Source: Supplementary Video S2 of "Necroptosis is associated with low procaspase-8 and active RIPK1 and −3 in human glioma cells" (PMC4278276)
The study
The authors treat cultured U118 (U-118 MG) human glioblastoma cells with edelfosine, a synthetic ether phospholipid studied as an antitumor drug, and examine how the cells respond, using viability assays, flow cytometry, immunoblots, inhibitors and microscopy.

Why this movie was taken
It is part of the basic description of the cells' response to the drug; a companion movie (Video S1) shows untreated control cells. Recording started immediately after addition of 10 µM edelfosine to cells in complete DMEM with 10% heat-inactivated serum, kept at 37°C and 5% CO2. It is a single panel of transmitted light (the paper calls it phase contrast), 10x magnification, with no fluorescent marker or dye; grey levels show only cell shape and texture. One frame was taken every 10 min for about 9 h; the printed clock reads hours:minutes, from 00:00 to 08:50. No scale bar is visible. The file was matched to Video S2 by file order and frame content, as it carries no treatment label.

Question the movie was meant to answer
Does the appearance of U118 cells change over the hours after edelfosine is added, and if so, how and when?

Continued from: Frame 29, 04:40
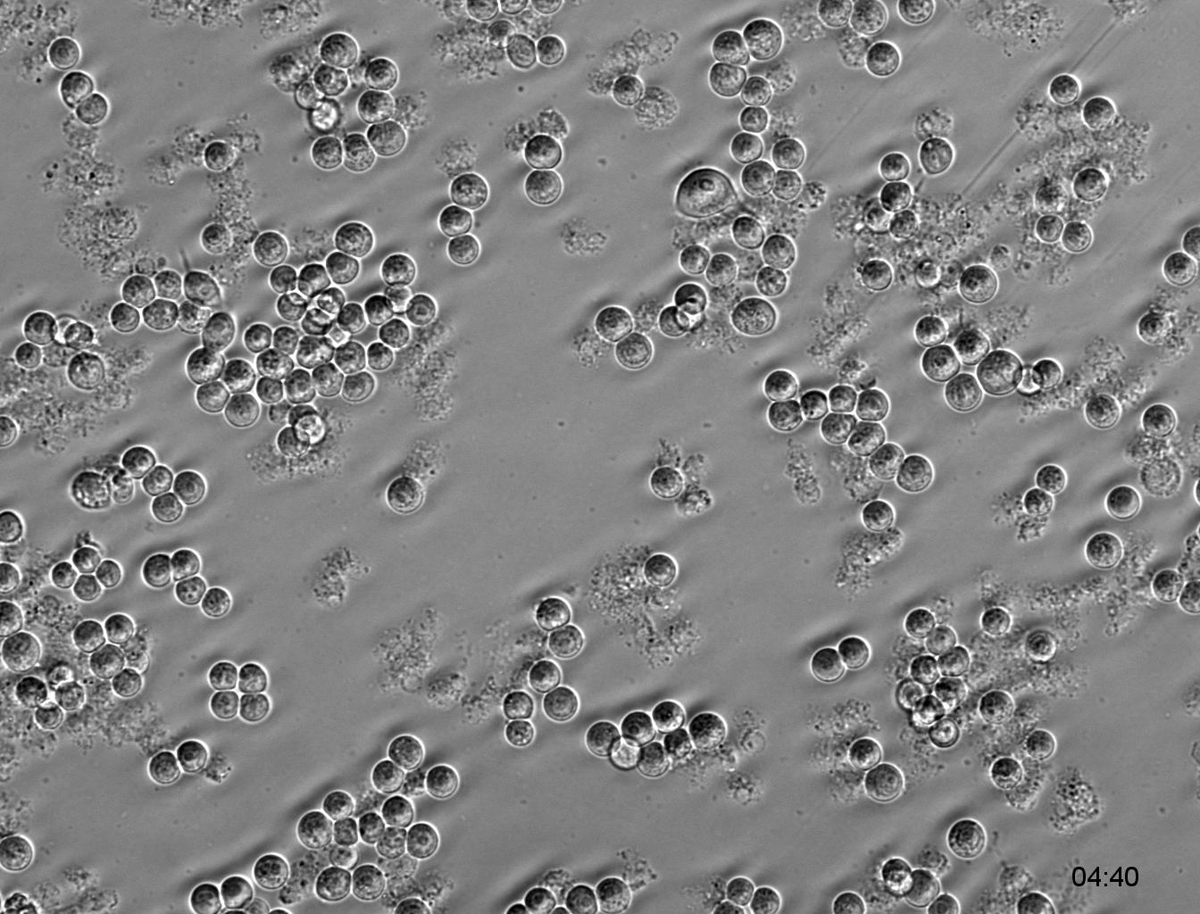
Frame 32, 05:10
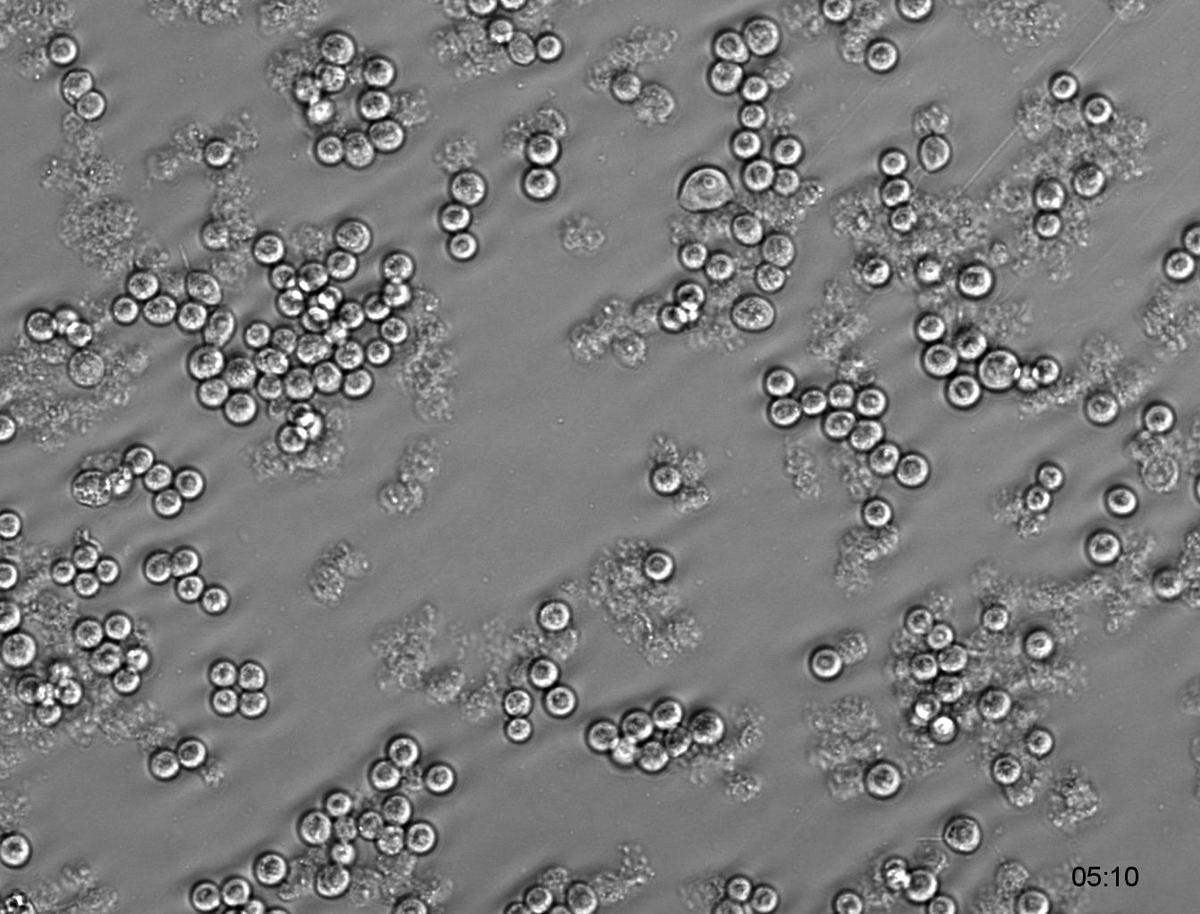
The surviving U118 cells are still being lost one at a time, and most of those losses still look like rupture. The solitary round cell below the large left cluster is whole at 04:50 and a granular patch by 05:00. Over the same step, one member of the isolated pair at lower right becomes a ghost while its partner stays intact. Another pair, left of the broad cell, keeps both outlines until 05:00 and is residue by 05:10, again without visible blebbing beforehand.

The cell with vacuole-like spots keeps its outline, so vacuolation, if that is what it is, does not lead to immediate lysis. The quartet and broad dome also persist.

A refocus at 05:10 makes survivors look smaller and bright-centred; this is not shrinkage. A few, including an oval cell below the dome, stay pale and granular in that focus. They may be flatter, or may have lost cytoplasmic content through a leaking membrane; whether they rupture next will help decide.

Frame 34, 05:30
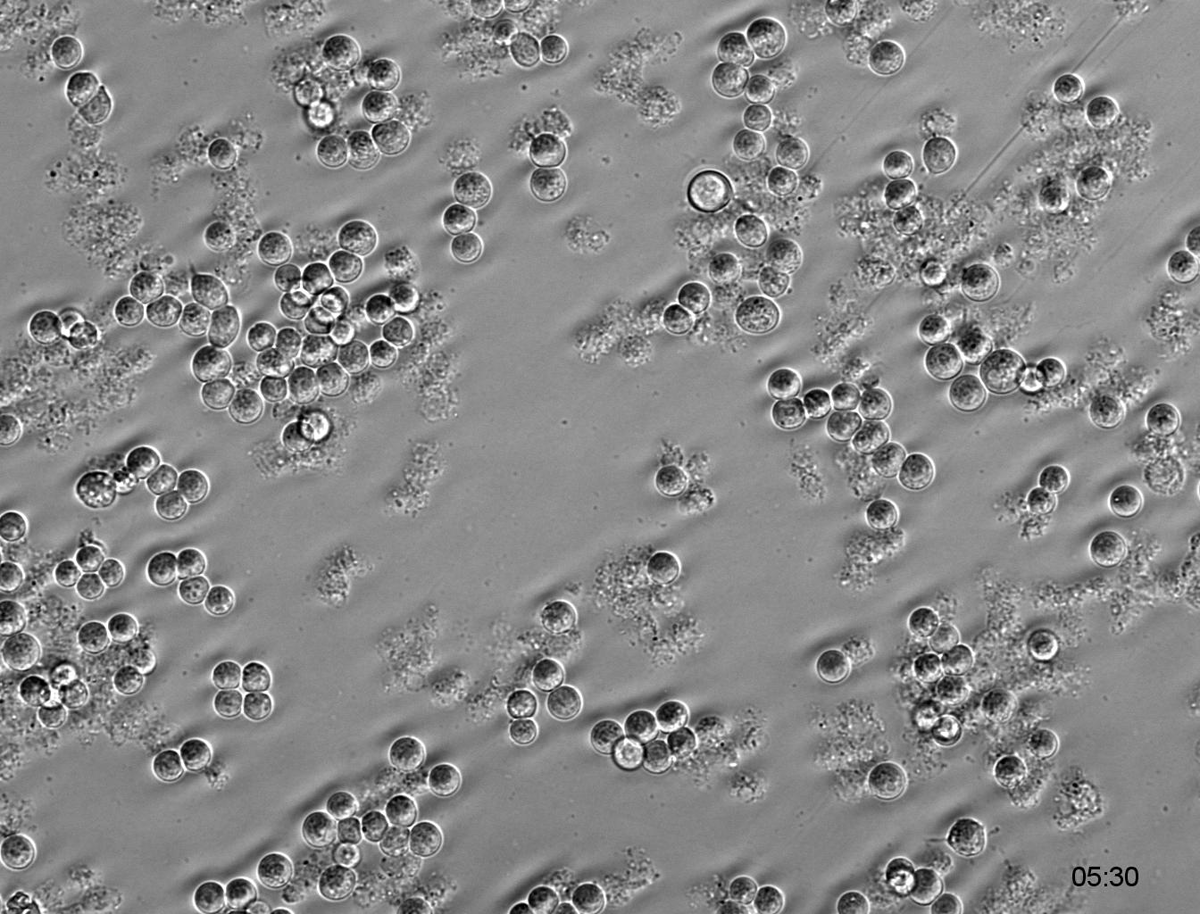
The U118 cells keep rupturing individually, and paleness proves an imperfect warning of lysis. A pale, granular cell inside the large left cluster breaks down by 05:20, but the equally pale oval cell below the dome keeps its boundary at 05:30. Pallor may mark a leaking membrane in some cells and only a flatter shape in others. Conversely, two cells at that cluster's right edge look sharp-edged at 05:20 and are granular ghosts by 05:30, with no visible shrinkage or blebbing first, so abrupt membrane failure still fits best.

The broad dome loses its last pointed corner and becomes a highly refractile sphere, probably because its remaining attachment has given way. It is still intact, so rounding and lysis remain separable. The vacuole-like spots in the left cell are now discrete and its outline persists, strengthening the case for true vacuoles. The quartet also survives. The survivors' apparent enlargement and darker interiors at 05:30 follow a refocus and should not be read as swelling.

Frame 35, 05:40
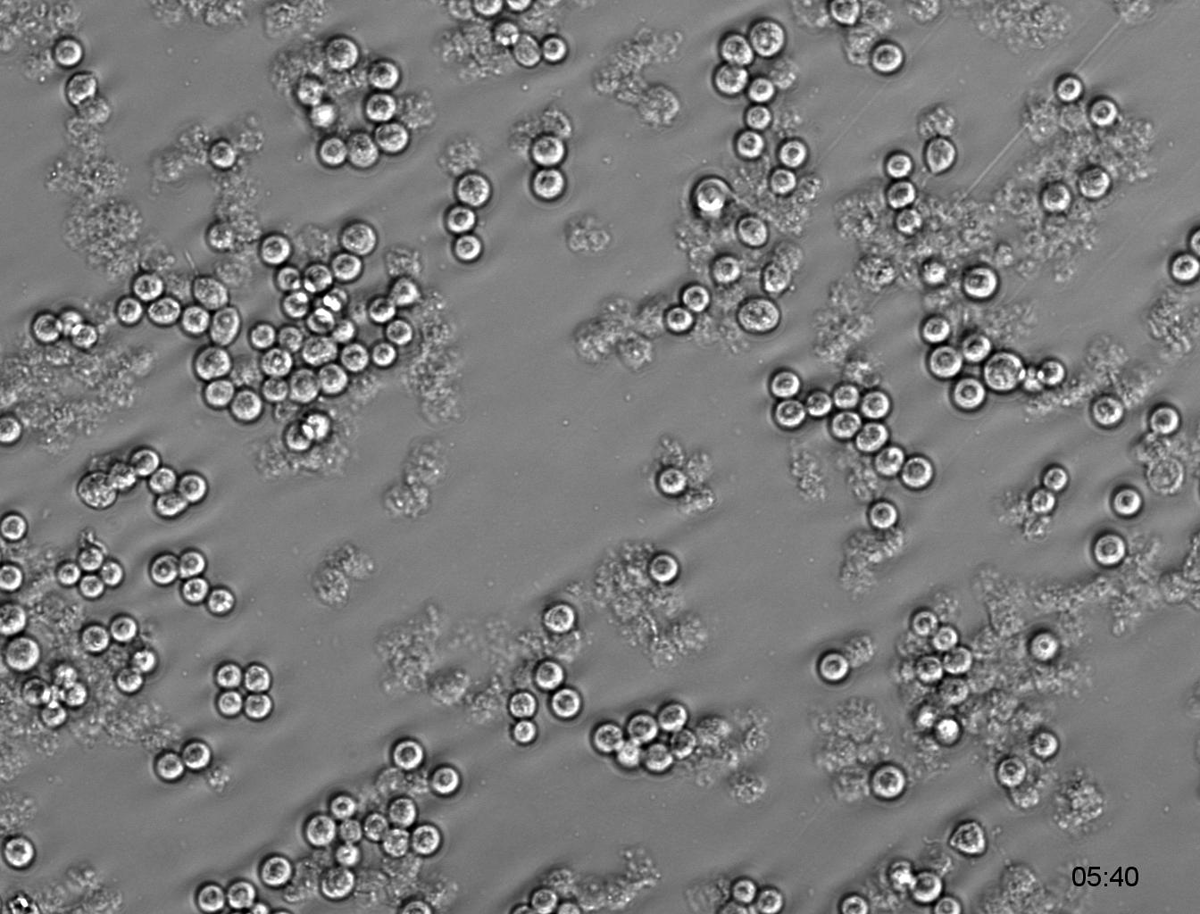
The U118 culture keeps losing single cells by apparent membrane rupture, at a steady rather than accelerating pace. In the upper-left pair, the lower cell has a sharp edge at 05:30 and is a granular ghost of similar size by 05:40, while the partner touching it stays whole. One of the two cells above the oval cell below the dome also becomes a ghost, and its neighbour survives. These side-by-side differences again suggest that each cell reaches its own limit of membrane damage.

The isolated quartet and the pale oval cell persist. The oval cell still has a clear boundary, so its pallor need not mean imminent rupture. The rounded former dome is also intact, but it is no longer circular: a bright bulge extends from one side, which may be a bleb or the start of elongation.

The spotted left cell stays outlined, and its bright spots blur into patches after a refocus, which neither adds to nor removes the case for vacuoles. The same refocus makes survivors look smaller and bright-centred, which is not evidence of apoptotic shrinkage.

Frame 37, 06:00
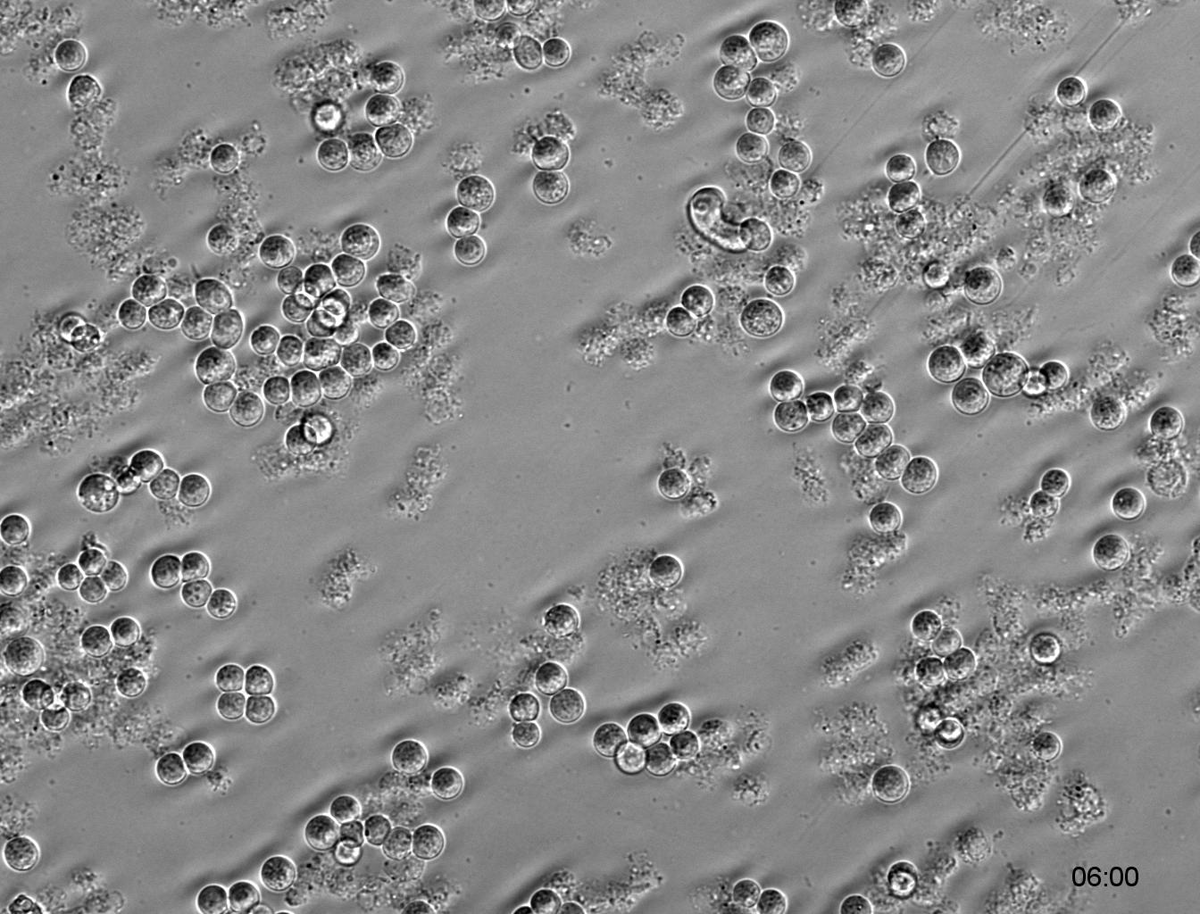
The U118 cells continue to lyse one by one, while the former dome changes shape without lysing. It stretches from a near-circular outline at 05:30 to a smooth, bent body lying against its neighbour by 05:50, with its nucleus at one end at 06:00. It shows no flat edge or fine processes, so respreading is unlikely. The bent body is about twice as long as the earlier circle but clearly narrower, so a rigid cell simply tipping over does not explain it; a large bulge pushed out by a weakened, deformable cortex is more likely.

A cell under the left chain is a ghost by 05:50. By 06:00, two cells of the upper-left ring have become granular residue with no visible shrinkage or budding first, again favouring membrane rupture. A solitary cell near the bottom takes a different route: it turns angular, almost triangular, by 05:40 and only then becomes a ghost at 06:00, so some cells lose cortical support before the membrane gives way.

The quartet and pale oval cell persist. The left spotted cell shows discrete bright spots again in this focus, so true vacuoles remain plausible. Darker interiors and bright rims are refocusing.

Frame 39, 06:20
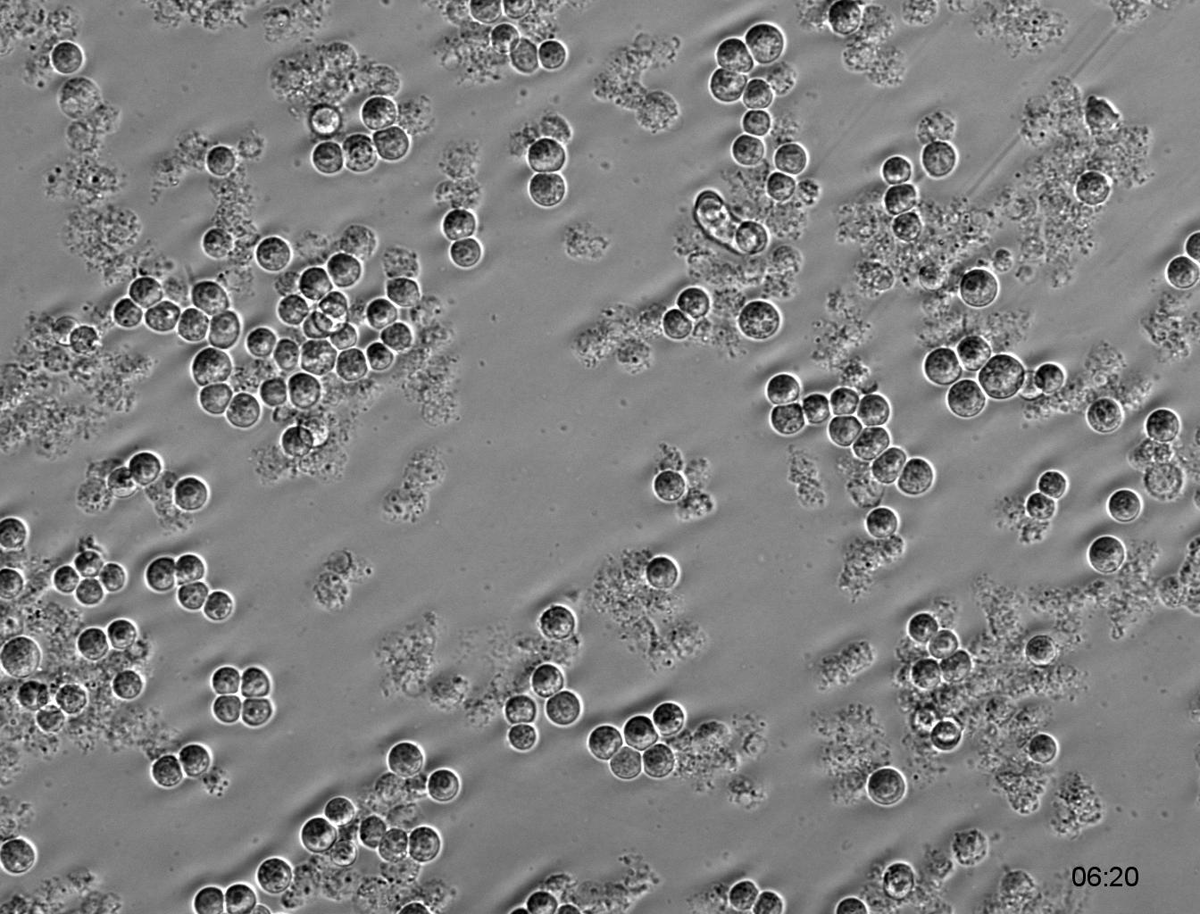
The spotted cell on the left has finally ruptured, so its slower decline ended in lysis, like that of its neighbours. It is whole with bright spots at 06:00 and a granular ghost by 06:10, about 90 minutes after the spots appeared. If they were vacuoles, they probably marked membrane stress that this cell tolerated for a time. One cell cannot show that vacuolation leads to rupture.

Its chain then loses a smooth, clearly nucleated cell by 06:20, while the cell beyond it survives. The top cell of a nearby trio collapses over the same step and its two partners stay intact. The upper-right cell of the large cluster becomes a ghost by 06:10. None shrinks or buds first, so necrotic membrane failure still fits best.

The former dome keeps a smooth outline but looks somewhat shorter and straighter, and a rounded cap stands out at the end that held the nucleus. This fits cytoplasm shifting inside a deformable cortex better than a rigid cell rolling. Bright patches inside it may be vacuoles or optical effects. The quartet and pale oval cell persist.

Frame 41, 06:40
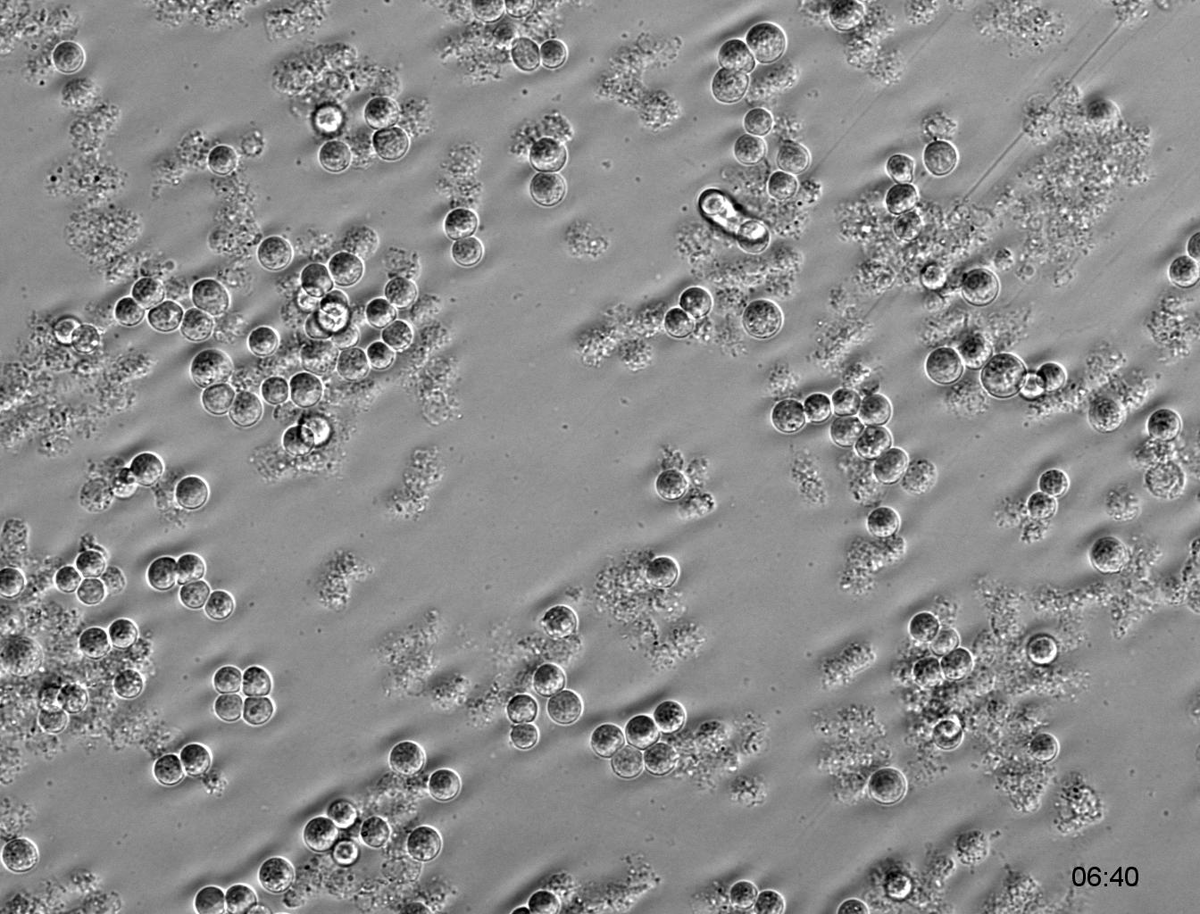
The U118 cells rupture in larger numbers over this interval, so the steady pace I described at 05:40 no longer holds. In the chain right of centre, the upper-left cell and the cell at the opposite end are sharp-edged at 06:30 and granular remains by 06:40. Over the same step, the lowest large cell of the group above and a solitary cell to its right become ghosts. None visibly shrinks or buds first, so sudden membrane failure still fits. Ten minutes earlier, a cell in the upper-right debris and one in the upper-left ring had already broken down. Since losses include a cell touching no other, the cluster of events probably reflects many cells nearing their limit together, not spread by contact.

The former dome tapers over its neighbour at 06:30, then becomes a smooth, straight rod. Rolling alone explains this less well, so a deformable, weakened cortex is more plausible, though tilt remains possible. The isolated quartet still survives. Bright-centred spheres lying above debris are probably loosened cells out of focus, not proven apoptotic ones.

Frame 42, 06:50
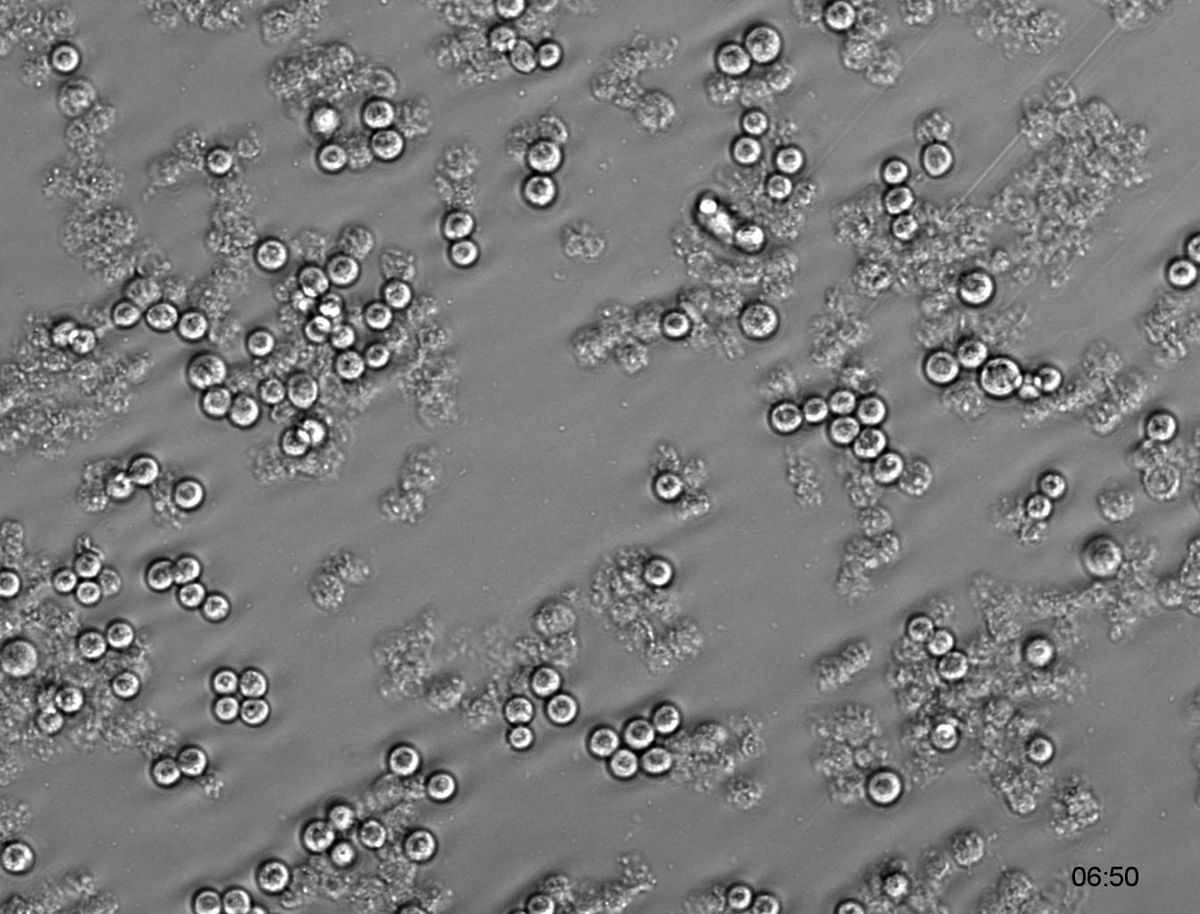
The U118 cells keep rupturing at the raised pace seen at 06:40, with at least seven lost in this step across well-separated groups. In the arched chain at the left of the large cluster, the large end cell becomes residue, while a smaller one fades to a granular ghost of nearly its original size, as expected if a permeable membrane lets contents escape without shrinkage. The lowest cell of the upper trio, one cell of a pair below the former dome and one member of a lower-right group fail beside intact partners. Two single cells, each resting by older debris, also become ghosts. Such scattered, near-simultaneous losses probably reflect many cells reaching their damage limit together, although harm from released contents cannot be excluded.

The rod-shaped former dome remains elongated but now looks uneven, with bright patches; a deforming cortex or vacuoles could explain this, but the refocus that also makes survivors bright-centred leaves it uncertain. The isolated quartet persists, so tolerance still varies widely.

